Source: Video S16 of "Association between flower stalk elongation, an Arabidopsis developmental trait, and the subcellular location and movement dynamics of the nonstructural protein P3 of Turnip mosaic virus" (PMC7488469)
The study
The authors compare P3 from two TuMV strains, UK 1 and JPN 1, which affect Arabidopsis development differently. They express fluorescently tagged P3 in Nicotiana benthamiana leaves by agroinfiltration and follow it by confocal microscopy.

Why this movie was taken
It belongs to the experiments where P3 is co-expressed with a second viral membrane protein, 6K2, from the same strain, here most likely JPN 1, in epidermal cells about 1 day after infiltration. Green is P3-GFP, red is 6K2 fused to cherry fluorescent protein, and purple is chlorophyll autofluorescence (chloroplasts). Left panel: merged fluorescence. Right panel: the same field with what appears to be a transmitted-light image added. Scale bar 10 µm. No clock is printed and the frame interval is not stated.

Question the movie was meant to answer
Where are P3 and 6K2 relative to each other and to the chloroplasts, and how does each signal behave over time?

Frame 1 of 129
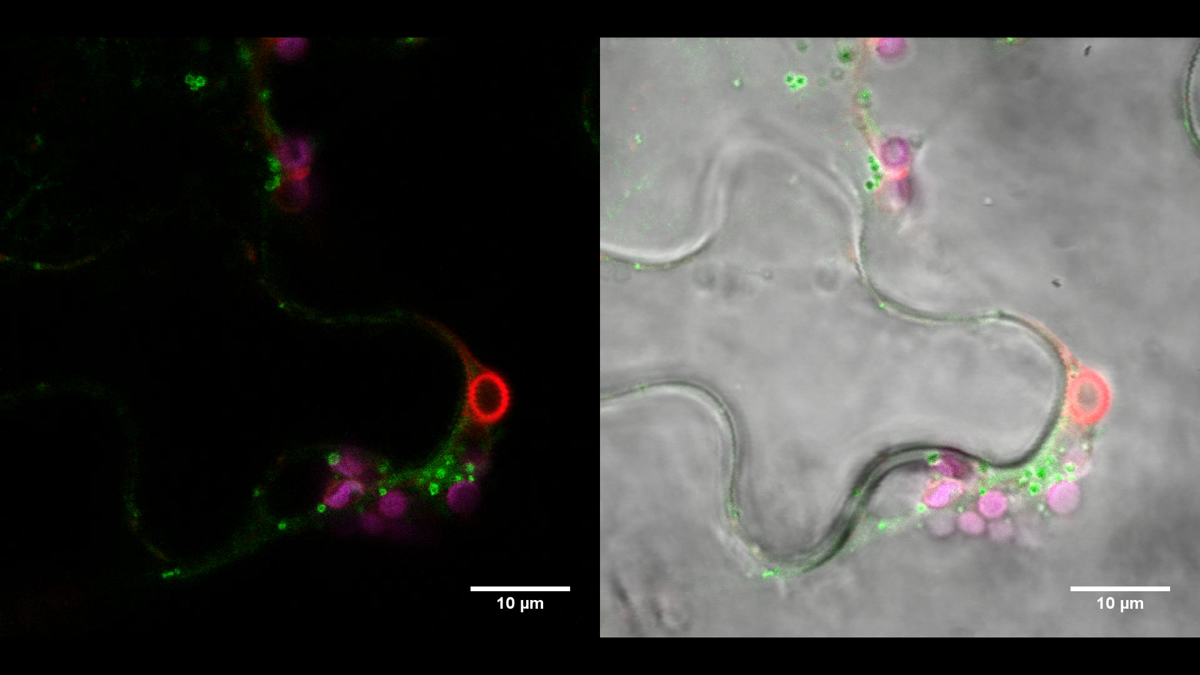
These are leaf epidermal pavement cells, in which a large vacuole presses the cytoplasm into a thin layer along the lobed walls, with pockets where organelles gather. Normally myosins pulling on actin stream ER and small organelles through this layer. The cells make only two viral membrane proteins. In other work, 6K2 remodels ER membranes into vesicles that reach chloroplasts and support potyvirus replication, and P3 can join those sites. The movie tests whether P3 and 6K2 share a compartment here and whether they move together.

At the start they are largely apart. P3-GFP coats many round bodies about 1 µm across, whose dark centres suggest a surface label, probably on lipid droplets or vesicles, though no marker identifies them. They crowd in the cytoplasmic pocket beside the chloroplasts, amid fainter P3 that may be ER. 6K2 is concentrated around one body of 4–5 µm that has a hollow centre without chlorophyll signal and little P3; it could be a large 6K2-induced membrane compartment or a remodelled organelle. Weaker 6K2 runs into the adjoining cytoplasmic strand and edges some chloroplasts, so both proteins lie near chloroplasts without clearly sharing a membrane. One frame cannot show which structures are mobile.

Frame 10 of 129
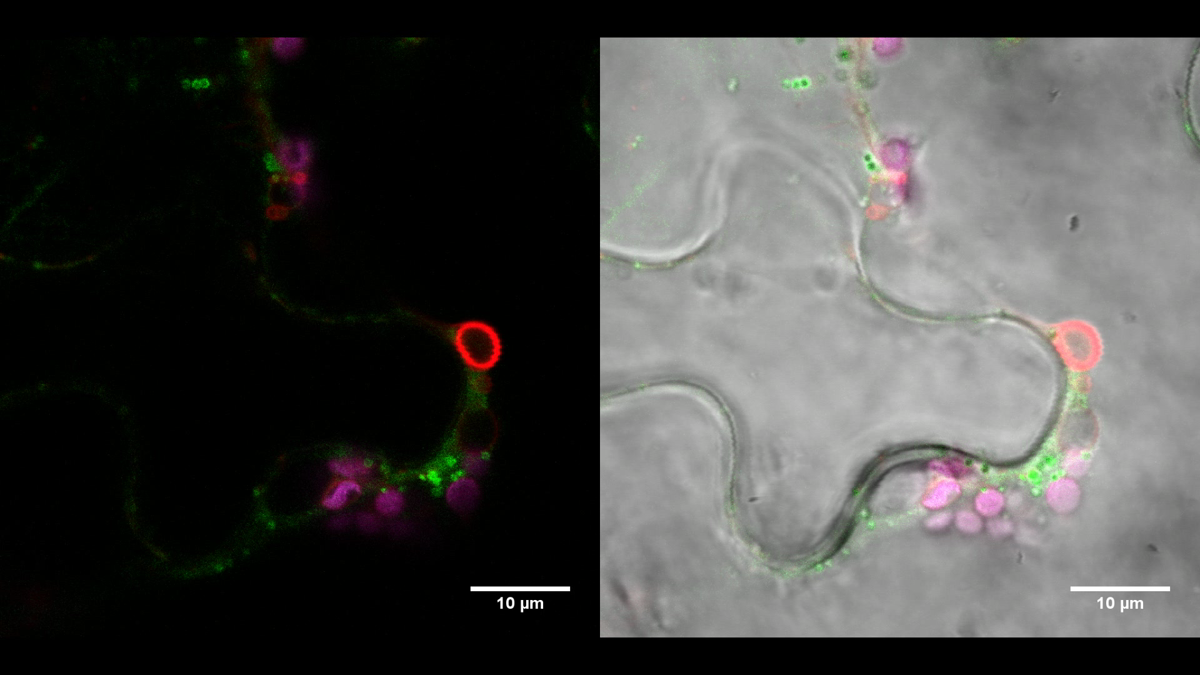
The large 6K2 compartment travels on its own, leaving most P3 bodies behind. It hugs the wall and moves about 5 µm away from the chloroplast pocket toward the thin cytoplasmic strand. Each image is held for several frames, so only two new views fall here, separated by a small step and then one of about 4.5 µm, and the pace between them is not seen. Its outline tilts but stays closed. Walls and most nearby chloroplasts hardly shift, so this is transport rather than drift, probably actomyosin-driven, though the frames cannot separate direct pulling from being carried by streaming cytoplasm.

As it leaves, it uncovers a second hollow body of about 5 µm, thinly edged by 6K2, which already lay between it and the nearest chloroplast, so this body is not new. A small 6K2 spot lies between the two. Diffuse P3 occupies the same cytoplasm, but the P3-coated bodies gather into a tighter clump beside the chloroplasts. Farther up the wall, small 6K2 bodies appear beside a chloroplast pair, with tiny P3 points against them. P3 and 6K2 therefore remain neighbours, mostly on separate structures.

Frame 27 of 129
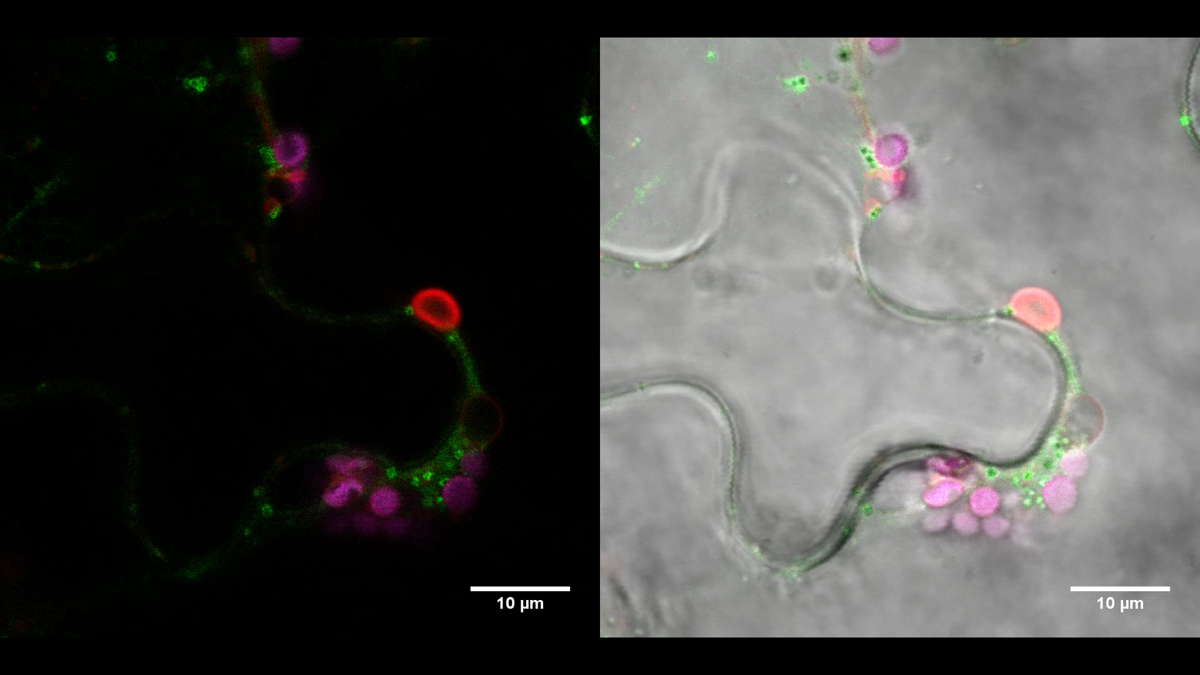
The 6K2 compartment keeps travelling along the cell edge, rounding the lobe's bend about 5–6 µm farther from the chloroplast pocket. It advances at each of the three new images, by about 1.2, 1.5 and 3 µm, but these may not be evenly spaced in time, so the longer last step need not mean faster movement. The second, faintly 6K2-edged body shifts only about 1 µm the same way. Such unequal movement in the same cytoplasm argues against wholesale drift and suggests different tethering or motor engagement. The compartment flattens along the wall as it turns, and 6K2 signal fills more of its interior; tilting or a new optical section through its membrane could explain that without new 6K2.

Some P3 bodies now accompany it: one is at its leading edge in all three images, and another, probably the one first seen beside the second body, catches up behind. Both remain distinct from the 6K2 rim, so shared tracks or streaming could explain this as well as binding. The P3 clump loosens, so its earlier tightening was transient, and a P3 body appears against the small 6K2 bodies by the upper chloroplasts.

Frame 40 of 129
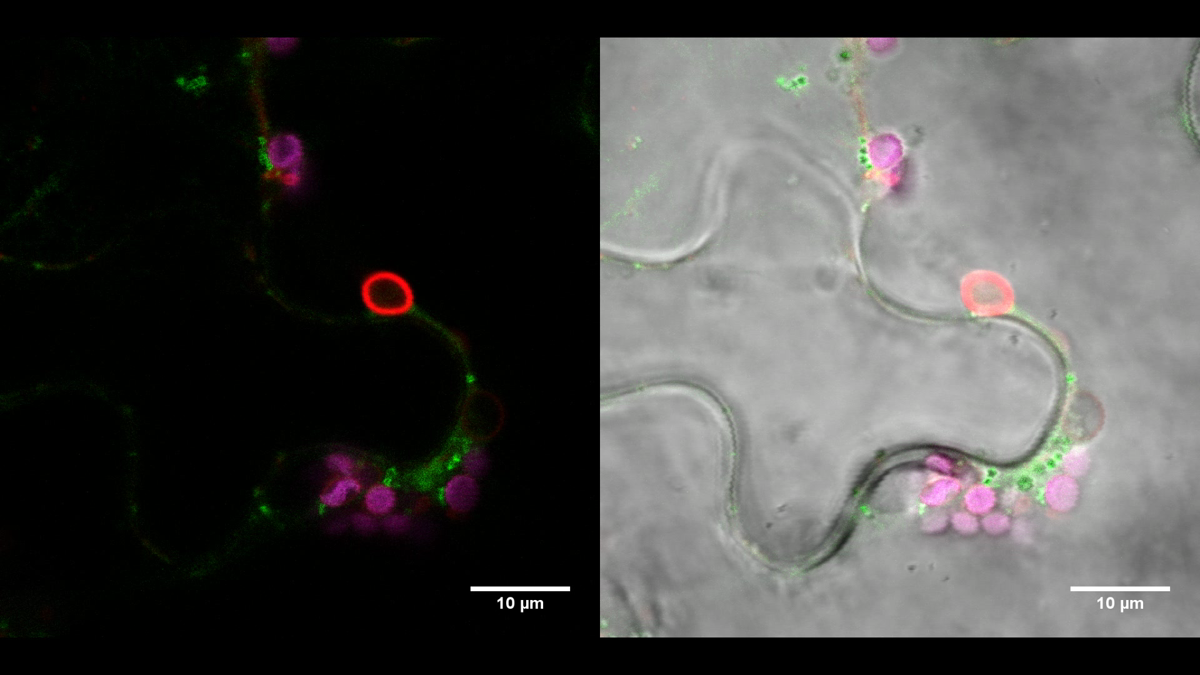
The 6K2 compartment continues along the lobe margin, advancing about 2 µm to the first new image and roughly 3.5 µm to the next. It keeps one direction and has not stopped at any view so far, which fits directed actomyosin transport or sustained streaming; the uneven, unstated spacing of the images cannot tell steady movement from bursts. The second 6K2-edged body stays put. The compartment's rim is again sharp and its interior dark, supporting the earlier view that the apparent filling came from tilt or optical section.

The P3 bodies do not stay with it. The leading one and the follower come to lie between the compartment and the wall, but neither is evident at its rim in the next image, after it has moved on. They were overtaken or left the focal plane, so stable attachment looks less likely. Another P3 body has entered the strand near the second body, and a faint 6K2 patch now lies ahead of it.

By the upper chloroplasts, the lower 6K2 body and its adjoining P3 body disappear together, along with a hollow neighbour, suggesting that organelle group moved away or out of focus.

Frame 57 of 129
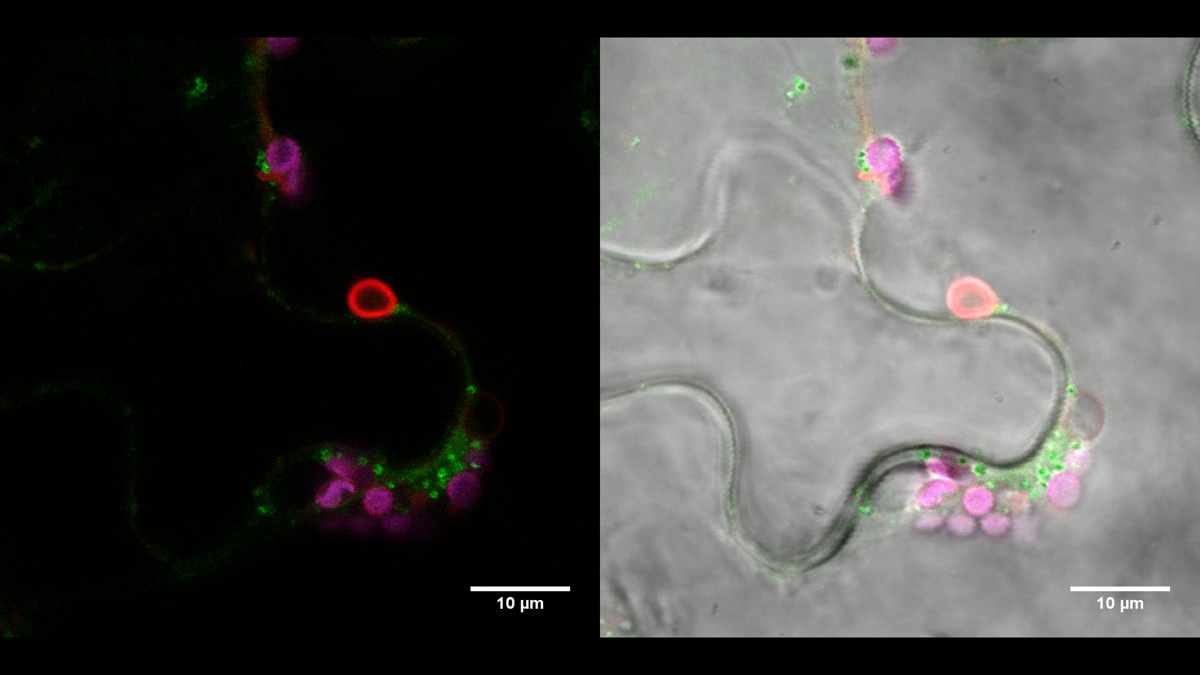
The 6K2 compartment has slowed sharply, advancing only about 1.5 µm along the lobe margin over three new images, in steps of roughly 0.6, 0.1 and 0.9 µm. Steps this short after a run of 1–3.5 µm steps point to a real loss of drive or rising drag or tethering, whatever the spacing of the images. The second 6K2-edged body still holds its place.

A P3 body appears at the compartment's trailing edge, where the rim tapers toward the strand. It could be docked or merely wedged in the same narrow cytoplasm, but it remains a separate point, and P3 still does not coat the 6K2 rim. The P3 body beside the second 6K2-edged body stays put, then ends slightly nearer the chloroplast pocket, so the two proteins' carriers do not share a single flow.

Within the pocket, the P3 bodies spread out among the chloroplasts as separate, often hollow units, showing that their clumping is reversible. By the upper chloroplasts, 6K2 and P3 bodies rearrange side by side without merging.

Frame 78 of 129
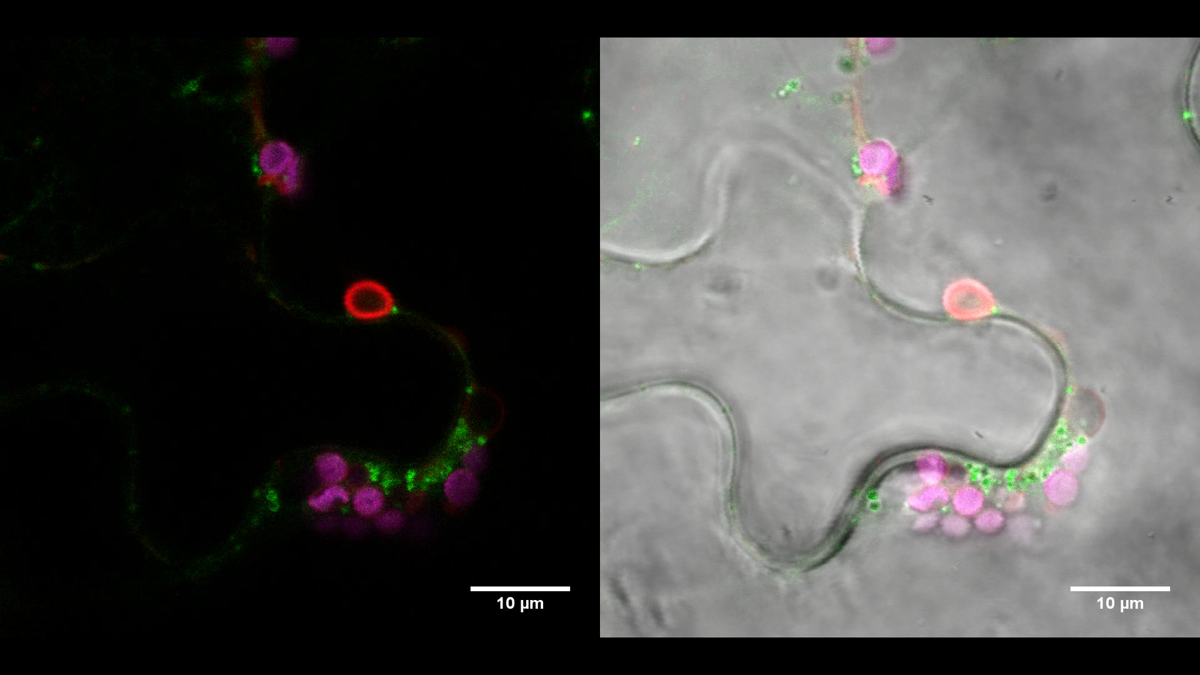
The 6K2 compartment has almost stopped, shifting less than about 0.5 µm along the lobe margin, while P3 bodies keep rearranging. The cytoplasm's transport machinery is therefore probably still working, and the pause is local: the compartment may be tethered, wedged against the wall or disengaged from its motors. The second 6K2-edged body also holds its place.

P3 signal persists where the parked compartment's rim meets the strand, brightening, fading and returning as a compact spot. This could be one docked body crossing the focal plane or successive visitors, but P3 still does not spread around the rim. Another P3 body appears midway along the strand and is gone by the end, while the one beside the second body stays put.

In the pocket, the dispersed P3 bodies gather into clusters along the wall side of the chloroplasts, and hollow P3 bodies group at its far end. A small 6K2 ring among the chloroplasts sharpens briefly, then blurs, without a P3 coat. The proteins remain neighbours on largely separate membranes.

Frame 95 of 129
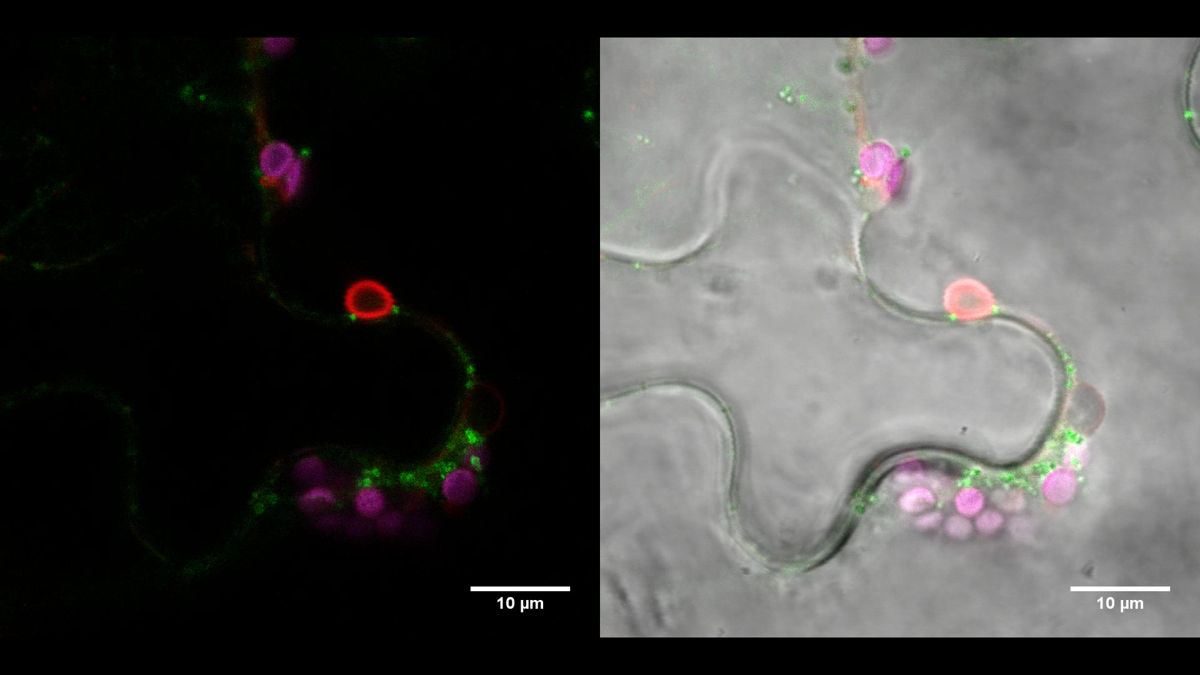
P3 bodies keep moving along the wall while the 6K2 compartment stays parked, so its pause now looks like local tethering, wedging or loss of motor engagement rather than a general transport failure. Its rim keeps its place and shape, and a P3 spot at its strand-side edge is present in every new image. That persistence makes a docked or trapped body likelier than a series of visitors.

Another P3 body appears midway along the strand and is later gone from there. By the end, a new spot lies at the opposite, wall-side edge of the compartment. It may be the same body having slipped past, but the passage itself is not seen. Beside the stationary second 6K2-edged body, one P3 spot becomes a short file, suggesting more P3 bodies are entering the strand from the pocket.

The chloroplasts at the far side of the pocket lose over a third of their chlorophyll signal while those by the second body and up the wall keep theirs. They are probably sinking out of the optical plane as the pocket rearranges, not bleaching. P3 bodies there string out and then regroup, while the hollow group at the far end breaks up, some of which may be the same change in depth. P3 touches the 6K2 rim only at points, so contact still does not mean a shared membrane.

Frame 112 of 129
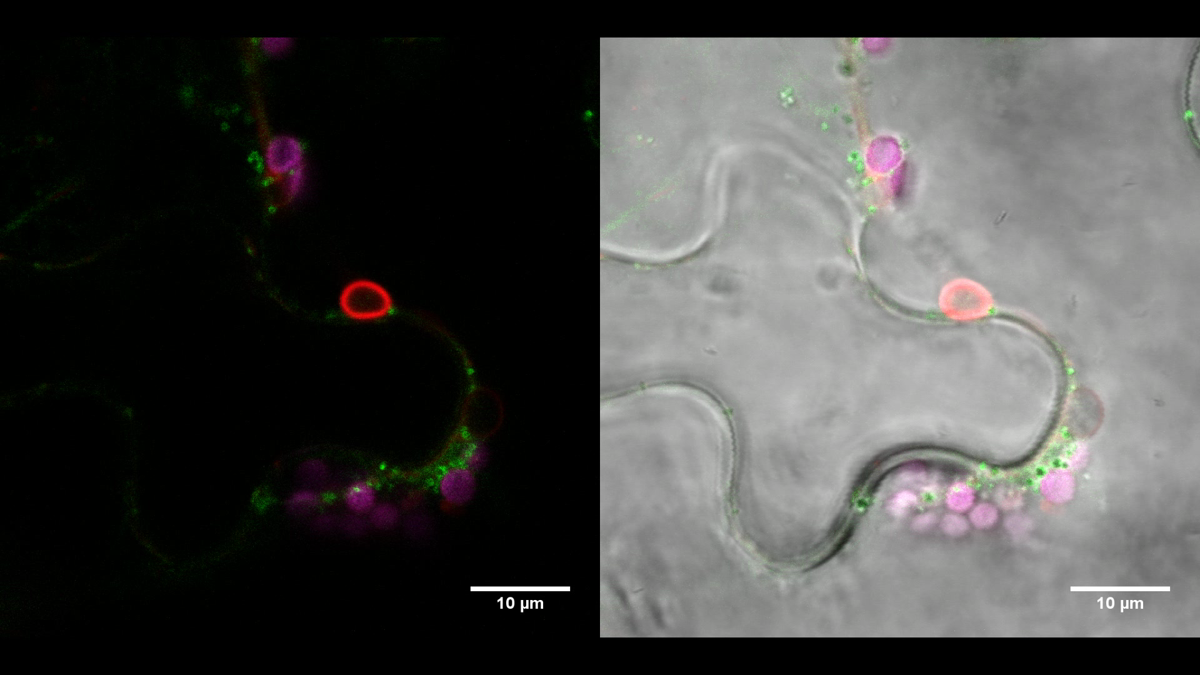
The parked 6K2 compartment keeps its place against the wall to within about 0.4 µm, while P3 bodies continue to redistribute around it, so transport still works and the restraint is local. The P3 spot at its strand-side edge is seen in all three new images, fainter in the middle one, and partly overlaps the 6K2 rim. That strengthens the case for docking or trapping, though overlap this small could be two adjacent membranes blurred together. The spot at the opposite edge soon disappears from there. Since both spots were present together at frame 95, it was probably a separate body, not the first having slipped past.

The P3 file beside the second 6K2-edged body changes spacing and brightness but two bodies remain at the end, while hollow P3 bodies gather beside the upper chloroplast pair, next to a persistent 6K2 patch that they do not coat. In the pocket, P3 bodies appear in the gap between chloroplasts, strung along one line, as the far-side chloroplasts keep dimming out of the optical plane. Most P3 bodies, 13 of 17 at frame 112, coincide with dark spots in transmitted light, as they did at the start. That points to refractile contents and favours lipid droplets over plain vesicles, though no lipid marker confirms it.

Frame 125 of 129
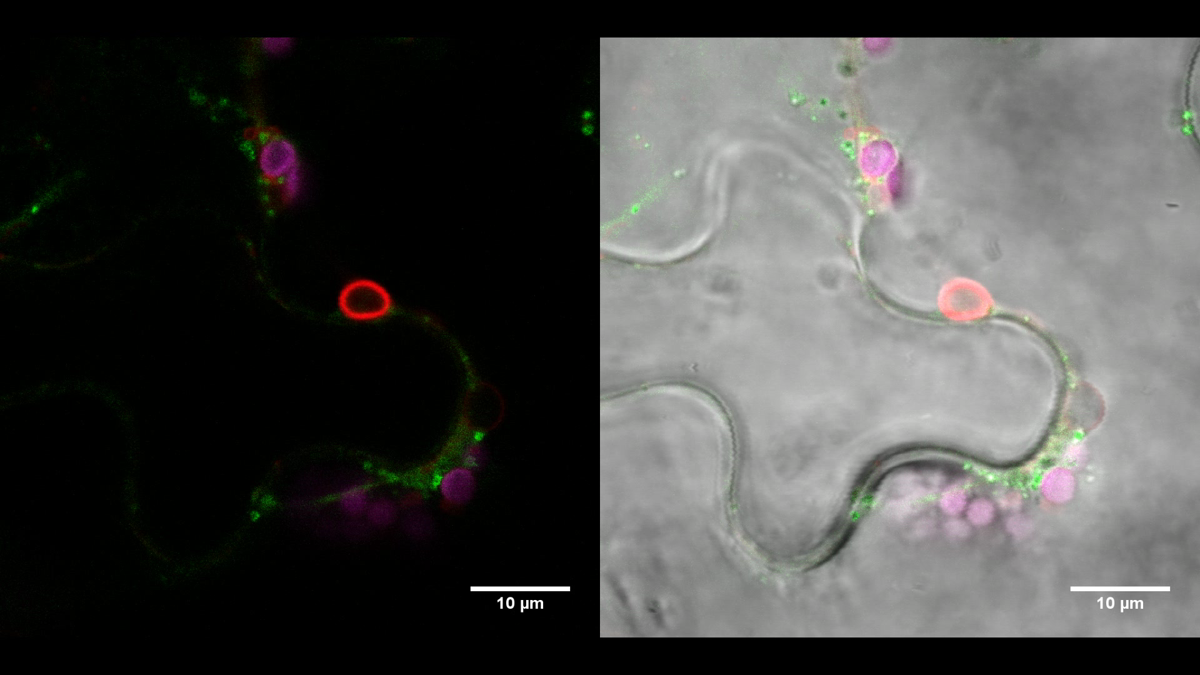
The P3 body at the parked 6K2 compartment's strand-side edge no longer holds its place. The compact spot is gone by the first new image, leaving only faint P3 there at the end, while the rim does not move. It slipped away or left the focal plane, so the docking or trapping suggested earlier was at most temporary. A small P3 body about 5 µm along the strand could be the departed one, but the link is not seen; at the end a spot lies nearer the rim, under 4 µm away, so if it is one body it is now heading back. The second 6K2-edged body also stays put.

In the pocket, P3 bodies first line up in file across the dimming chloroplasts. By the end they are no longer distinct there, and a thin, straight P3 strand runs along the same line amid more sheet-like P3. This fits P3 bodies travelling along a cytoplasmic strand whose ER also carries P3, probably beside actin, though no ER marker confirms it. The far-side chloroplasts have by now nearly left the optical plane while others keep their signal, so some P3 bodies may have sunk with them. At the upper chloroplasts, 6K2 patches become clearer beside and above the organelles, with P3 bodies crowded against them. The two signals interleave yet remain mostly on distinct structures.

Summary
Leaf epidermal cells carry organelles along walls in a thin, probably actomyosin-driven cytoplasmic layer, and P3 and 6K2 here ride mostly on different cargo within it. No clock is given, so times are frame numbers; the 129 frames hold only 22 distinct images, each repeated for 4–8 frames, so pace within a hold cannot be read. At frame 1, P3-GFP coats roughly 1 µm hollow bodies crowded near chloroplasts, while 6K2 is concentrated around one 4–5 µm compartment. That compartment then travels in one direction along the lobe margin, roughly 10 µm by frame 27 and another 5 µm by frame 40. It slows sharply, adding about 1.5 µm by frame 57, and from then to frame 125 shifts less than about 1 µm. A second, weakly 6K2-edged body, uncovered as the compartment leaves, drifts only about 2 µm in all.

P3 bodies cluster, disperse and enter the strand throughout, so transport continues and the compartment's arrest is local. A P3 spot is at its rim in every distinct image from frame 52 to 112, faint in some, then is gone by frame 125. From frame 87 the far-side pocket chloroplasts dim out of the optical plane while others keep their signal. P3 bodies file across them by frame 117, and a thin P3 strand marks the same line at frame 125. By the upper chloroplasts, P3 bodies and 6K2 patches repeatedly rearrange side by side.

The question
The movie answers this partly. P3 and 6K2 share the same cytoplasm and both lie near chloroplasts, but their bright signals mostly label separate structures. The 6K2 rim lacks a P3 coat in every distinct image, and P3 touches it only at points. Their behaviour also differs: the 6K2 compartment travels, slows after frame 40 and then parks, while P3 bodies keep regrouping (frames 57–125). The least clear sites are the upper chloroplasts, where small 6K2 and P3 structures interleave (frames 27 and 125), and the thin cytoplasmic strands, where weak diffuse P3 and 6K2 run together and could share ER. One optical plane in one field cannot exclude weak overlap or prove chloroplast contact, and without a frame interval speeds, and any stop-and-go motion, are unknown. Without infection, it cannot show how the proteins meet during replication. In other work, 6K2 alone already reaches chloroplasts as small ring-like vesicles (PMC3656112).

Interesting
1. The P3 bodies look like coated droplets, and in the images sampled between half and four-fifths of them coincide with dark spots in transmitted light, far more than nearby cytoplasm does. P3 may sit on lipid droplets, perhaps arriving from ER, where P3 of another potyvirus is found (PMC11237411). In TuMV-infected leaves, lipid droplets cluster near 6K2-labelled compartments (PMC13583387). Confidence is moderate for a surface coat on refractile contents, lower for lipid-droplet identity. A neutral-lipid dye and an oleosin or seipin marker, alongside ER and Golgi markers, would test it.

2. The strongly 6K2-labelled compartment travels and the weakly labelled one nearly stays. 6K2 load might affect motor recruitment or tethering, but two bodies make this a weak guess, and they may be different organelles. In the paper's companion recording of this same cell edge, a similarly bright, hollow 6K2 compartment stays beside the chloroplasts, so strong labelling alone does not ensure movement. Tracking many bodies against 6K2 intensity, with plastid, ER and tonoplast markers, then adding latrunculin B or dominant-negative myosin XI tails, would separate these possibilities.

3. A P3 body lingers at the parked compartment's rim, then disappears. It could be a transient contact for lipid or protein exchange, or simple trapping between rim and wall. P3 at that spot is persistent; that it is one body, or docked, is uncertain. Fast z-stacks, contact-site reporters and a 6K2 mutant that cannot remodel membranes would help.

